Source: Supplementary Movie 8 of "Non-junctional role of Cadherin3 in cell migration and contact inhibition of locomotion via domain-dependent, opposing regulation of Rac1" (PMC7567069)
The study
The authors film mesendoderm cells from gastrula-stage Xenopus laevis embryos, as sheets and as dissociated single cells crawling on fibronectin-coated glass. They test what the adhesion protein Cadherin3 (Cdh3) does in cell migration and in contact inhibition of locomotion, in which a cell stops or changes direction after colliding with another cell.

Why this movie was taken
It belongs to a set comparing the small GTPase Rac1 in wild-type cells and cells expressing truncated Cdh3. These single cells express ΔE-cdh3, which lacks the extracellular domain, and a membrane-targeted Raichu-Rac FRET biosensor. One panel, confocal; pseudocolour shows Rac1 activity, measured as the YFP/CFP ratio. No colour key is printed; warm colours are presumably higher activity. The recording is meant to cover a cell-cell collision; which cells take part is not marked. Images every 15 s; printed clock 0 to 17 min. Scale bar 20 µm.

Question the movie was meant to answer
Where in a ΔE-cdh3 cell is Rac1 active, does this change over time around contact with another cell, and how does the cell move?

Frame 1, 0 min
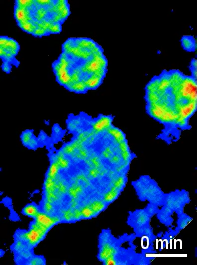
Mesendoderm cells from the Xenopus gastrula normally crawl over fibronectin using integrins, pushing out lamellipodia where Rac1 drives branched actin assembly through WAVE and Arp2/3. Cdh3 joins neighbouring cells through its extracellular domain, while its cytoplasmic tail binds catenins and other partners. In contact inhibition of locomotion, as known from migratory neural crest, N-cadherin contacts lower Rac1 at the contact and raise it at the free edge, so the cell turns away (PMC2913244). ΔE-cdh3 keeps the tail but cannot bind a neighbour's cadherin, so the movie asks whether such cells still organise Rac1 and react to collision. The Raichu sensor reports the local balance of Rac1 activation and inactivation at the membrane.

At the start, the large central cell is spread and elongated, about 70 µm long including a narrow process at one end, and Rac1 activity is patchy around its edge and low over most of its body. The highest ratios lie in that process and in a small knob near the other end, so Rac1 is not confined to a single front. Thin, low-ratio lamella-like patches lie beside it; whether they belong to this cell is unclear. The smaller neighbours are rounded, with several active patches each, and probably less spread. A clear gap separates the central cell from its nearest rounded neighbour. Direction of travel cannot yet be judged.

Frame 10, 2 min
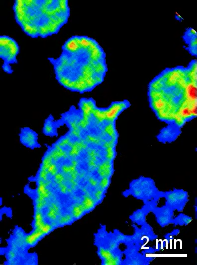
The central cell is building its protrusive activity at the end facing the nearest rounded neighbour. The small knob there first broadened into a blunt lobe, then became a single prong, and by 2 min forms a two-pronged fork. Rac1 activity is high where the prongs join and along the one pointing away from the neighbour, which fits local Rac1 activation feeding branched actin growth, although actin itself is not imaged. The other prong has closed the gap from about 10 to 3 µm, but no contact is visible, so this is still pre-collision behaviour.

At the opposite end, the process has absorbed its side knob, and its Rac1 peak has weakened without disappearing. The cell is thus probably shifting its polarity toward the forked end while staying anchored by a tail, its body stretching and narrowing between the two.

The nearest neighbour's Rac1 patches keep relocating around a rounded, stationary cell, suggesting no stable front.

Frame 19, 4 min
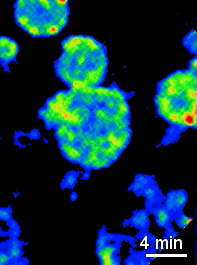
The central ΔE-cdh3 cell has collided with its rounded neighbour and hauled itself up against it instead of turning away; its centre moved about 20 µm while the neighbour barely shifted. The facing prong reached the neighbour at about 2.5 min and thickened into a bridge. The far tail, where Rac1 had just risen again, then lost that activity and let go within about 30 s, so the cell shortened from about 70 to 40 µm by 4 min. Low-ratio scraps behind it are probably membrane or retraction fibres left on the fibronectin. Tension released as substrate adhesions failed, with myosin contraction, would explain this speed; whether contact triggered it is unclear.

Rac1 rose on both sides of the bridge, peaking near 3.5–4 min before easing as the contact broadened. Migratory neural crest keeps Rac1 low at contacts, whereas premigratory neural crest, which has E-cadherin and no contact inhibition, keeps it high there (PMC4552721). The wild-type cell in the companion movie also has high Rac1 at its fresh contact, so this early rise does not by itself show that inhibition has failed. A new Rac1-rich lobe bulges beside the contact, while activity at the rear remains patchy, without a new leading edge there. ΔE-cdh3 cannot itself bind the neighbour, so any adhesion presumably uses endogenous cadherin or other molecules.

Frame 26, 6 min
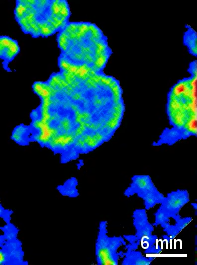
The central ΔE-cdh3 cell stays attached to its neighbour and concentrates protrusive activity on the flank beside the contact. The earlier lobe sharpened into a Rac1-rich prong between 4 and 5 min, then shrank as its signal fell. By the later 5-min frames, Rac1 had flared in two new projections: a knob nearer the contact and a thin prong farther along. At 6 min a short finger and a separate active patch remain. Such short-lived bursts fit local Rac1 activation and actin assembly without a stable leading edge, perhaps because the protrusions fail to hold on the fibronectin.

Rac1 at the contact rises and falls, but a band remains as the junction broadens from about 13 to 20 µm, so there is no sustained local shutdown. The pair has shifted several micrometres together, bringing the neighbour against a third rounded cell. The central cell may be pushing, or the neighbour may be moving itself; neither separates.

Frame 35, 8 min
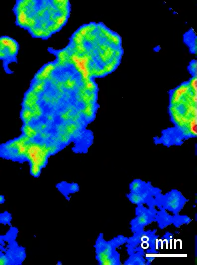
The central ΔE-cdh3 cell now builds a persistent protrusion opposite the contact, so it can repolarise after collision, although it has not separated. From just after 6 min, Rac1 activity spread along the far corner as a crescent, then concentrated in a lobe that advanced about 13 µm and sent out a narrow prong by about 7.5 min. Rac1 peaks where the prong joins the body, as expected if active Rac1 feeds actin growth there. A low-ratio sheet now runs from beside the prong to the field edge; a low-ratio patch had lain nearby before the front arrived, so the sheet may not belong to this cell. The cell lengthened from about 43 to 57 µm and narrowed, which suggests traction from the new front against the attached end. Small prongs near the contact meanwhile came and went.

Rac1 stays high at the junction and condenses into a tighter band, so front formation did not require lasting local Rac1 loss. This resembles contact inhibition with repolarisation but incomplete release. Pull on the contact is another possible cue: in mesendoderm sheets, tension on cadherin contacts favours protrusion at the opposite end (PMC11360141). The neighbour swung around the contact and separated from the third cell by 8 min, perhaps levered by the central cell; its own motility could also contribute.

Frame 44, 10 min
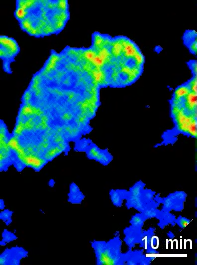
The central ΔE-cdh3 cell turns its narrow outgrowth into a broad end while still holding the neighbour, so repolarisation continues without release. Around 9 min the narrow prong thinned and withdrew, and the cell body then filled the space behind it, leaving a blunt end about 20 µm wide with Rac1 activity along its edge. Rac1-driven actin assembly may now be spread across a wider front, but the end has not advanced since 8 min and overall length changed little, so there is no net escape. A higher-ratio body at the field edge, probably another cell, now touches this end.

The rounded neighbour swung another 10 µm or so around the junction. Junctional Rac1 flared repeatedly, most strongly along the whole contact just before this frame, then broke into spots, again without sustained shutdown. A small prong rises at one corner of the junction, where its owner cannot be told, and the neighbour gains a Rac1 patch on its far side, perhaps the start of its own repolarisation.

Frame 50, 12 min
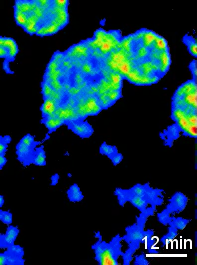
The central ΔE-cdh3 cell abandons its new front opposite the contact and pulls back toward the neighbour, so its repolarisation fails. Rac1 activity first intensified as a crescent at that far end, but by late in minute 11 the end had tapered and its peak had weakened. The end then retracted about 20 µm, mostly within about 30 s, leaving a thin fibre and low-ratio fragments on the fibronectin. As in the earlier tail release, weakened Rac1-driven protrusion followed by adhesion failure and myosin contraction would explain this, though neither adhesions nor myosin are imaged. The touching body at the field edge has separated too.

Rac1 stays high along the junction and in the prong at its corner, which widens into a lobe that stays with the central cell, its probable owner. The neighbour shifts about 12 µm outward without detaching, either pushed or crawling itself.

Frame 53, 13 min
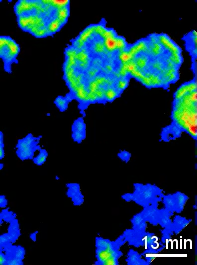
The central ΔE-cdh3 cell finishes collapsing its failed front and rounds up against the neighbour, shortening from roughly 50 to 38 µm. The free end retracts fastest in the middle of the minute, even though Rac1 activity along it had just brightened into a band. Local Rac1 activity was therefore not enough to hold this end out; weak fibronectin adhesion or strong myosin contraction probably overrode it. The cell leaves two anchors behind: a knob on a short stalk, whose brief Rac1 peak fades, and a low-ratio lobe drawn out on a nearly broken thread, as expected for retraction fibres under tension.

The pair shifts together, the neighbour by about 5 µm, while their junction narrows from about 17 to 13 µm. Junctional Rac1 shrinks from a broad patch to small spots, possibly the start of loosening, but the cells remain attached. The lobe beside the contact is resorbed into a smooth shoulder that keeps the strongest Rac1 spot, so high Rac1 there does not guarantee protrusion.

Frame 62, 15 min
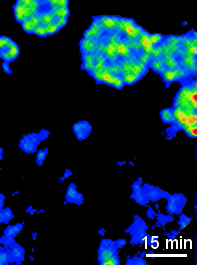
The central ΔE-cdh3 cell breaks its last fibres to the abandoned front and becomes an almost round cell about 34 µm across, still joined to its neighbour. Release is abrupt: within about 15 s of the last note the stalked knob and thread are gone and the free edge has recoiled 6 µm, as expected when tension outlasts adhesion. The stranded lobe then rounds up on the fibronectin.

The pair drifts more slowly, about 10 µm toward the neighbour's side, until the neighbour meets cells at the field edge. Pushing by the central cell, or traction by the neighbour, could drive this.

I suggested the junction might be loosening, but it widens again to roughly 17 µm. Junctional Rac1 flares repeatedly and ends strongest at one corner, beside a small prong of uncertain ownership. Other Rac1 patches shift around the edge and across the membrane over the body; a bud on the free side lasts only seconds. Rac1 is thus still active but not organised into an escaping front.

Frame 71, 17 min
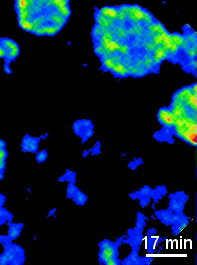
The ΔE-cdh3 cell stays tethered to its neighbour to the end of the recording, and its junction nearly opens but then recovers. Around 16 min the lower part of the contact parts, leaving a neck about 6 µm wide beside a small gap. By 17 min the connection has thickened again to roughly 14 µm, partly through a thin low-ratio sheet. Rac1 flares at the upper corner before the thinning, then on the neighbour's side of the neck, then in a broad patch at its base in the central cell. Such activity could support new protrusion that rebuilds contact, but mechanical rearrangement is also possible.

The pair moves together, the central cell by about 8 µm, and the neighbour parts from one of the cells it had met while still abutting low-ratio material at the field edge. The central cell tapers into the neck while a small spike trails behind, which suggests towing by the neighbour and weakens my earlier idea that the central cell pushes. Elsewhere its Rac1 patches keep relocating and only short spikes form, so no escaping front appears and the collision ends without visible separation.

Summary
Mesendoderm cells crawl on fibronectin using integrins and Rac1-driven actin protrusions. ΔE-cdh3 keeps the cadherin's cytoplasmic tail but cannot bind a neighbour. Here Rac1 activity formed shifting patches, and protrusions were short-lived. The central cell began elongated (0 min), extended a Rac1-active fork toward a rounded neighbour and met it at about 2.5 min. Its tail then released and the body moved about 20 µm up against the neighbour, with Rac1 raised at the contact (4 min). After side protrusions failed, it built an opposite front from just after 6 min; this stopped advancing at about 8 min and broadened by 10 min, while the Rac1-rich junction held. That front collapsed between late minute 11 and 13, and the cell rounded up, leaving fragments on the substrate. The pair then drifted together. Around 16 min the junction thinned to a neck, then thickened by 17 min. Weak substrate anchorage, myosin contraction and towing by the neighbour would explain this, but none was measured.

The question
Rac1 is active in several edge patches, and these relocate over seconds to minutes (0, 4, 17 min). Contact brings no lasting local Rac1 loss: activity peaks there near 3.5–4 min and flares repeatedly, with brief dips (as at 5.5 and 14 min), and concentrates at one corner after 15 min. Rac1 also rises opposite the contact from 6 to 10 min, so the cell can repolarise, but this front fails, and it stays joined for the remaining 15 min. The wild-type cell of Movie 7 differs in what follows contact, not in the first response. It too meets its partner with high Rac1 (about 1 min), but Rac1 then moves to its side (about 5 min) and to the opposite end (about 8 min), and it leaves by about 9 min. A ΔE-cdh3 pair in Movie 4 likewise rounds up and stays together for over 20 min. This fits defective contact inhibition, mainly a failure to hold a new front and release. Single examples, a smaller and rounded partner here, and no colour key keep the cause tentative. At 17 min the field edge cuts off the partner.

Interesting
First, the central cell moves largely by abrupt releases (about 3, 12–13 and 15 min clock or just before). Rac1 weakened before the first release and early in the second, yet the free end brightened during minute 13 and still retracted. Adhesion and contractility may therefore override Rac1, although the whole-cell ratio also rises whenever the cell rounds, so some brightening may reflect shape. The retractions are clear; the mechanism is a guess. Imaging paxillin, myosin and traction forces, with mild myosin inhibition, would test it.

Second, rounded cells, such as the one at the upper field edge, keep relocating Rac1 patches while staying in place. This suggests Rac1 cycling uncoupled from traction, perhaps through poor spreading. I am moderately sure of the pattern, less of the cause. Varying fibronectin density and imaging actin would help.

Third, the junction persists and rebuilds after 16 min although ΔE-cdh3 cannot bind. High contact Rac1 without separation resembles premigratory neural crest, where E-cadherin suppresses contact inhibition through p120 and Rac1 (PMC4552721); the ΔE-cdh3 tail might act similarly while endogenous cadherin holds the cells. Persistence is clear to 16 min, the rebuilding less so, and the mechanism is speculative. Calcium removal, a p120-uncoupled tail and locally photoinhibiting Rac1 would separate these roles.

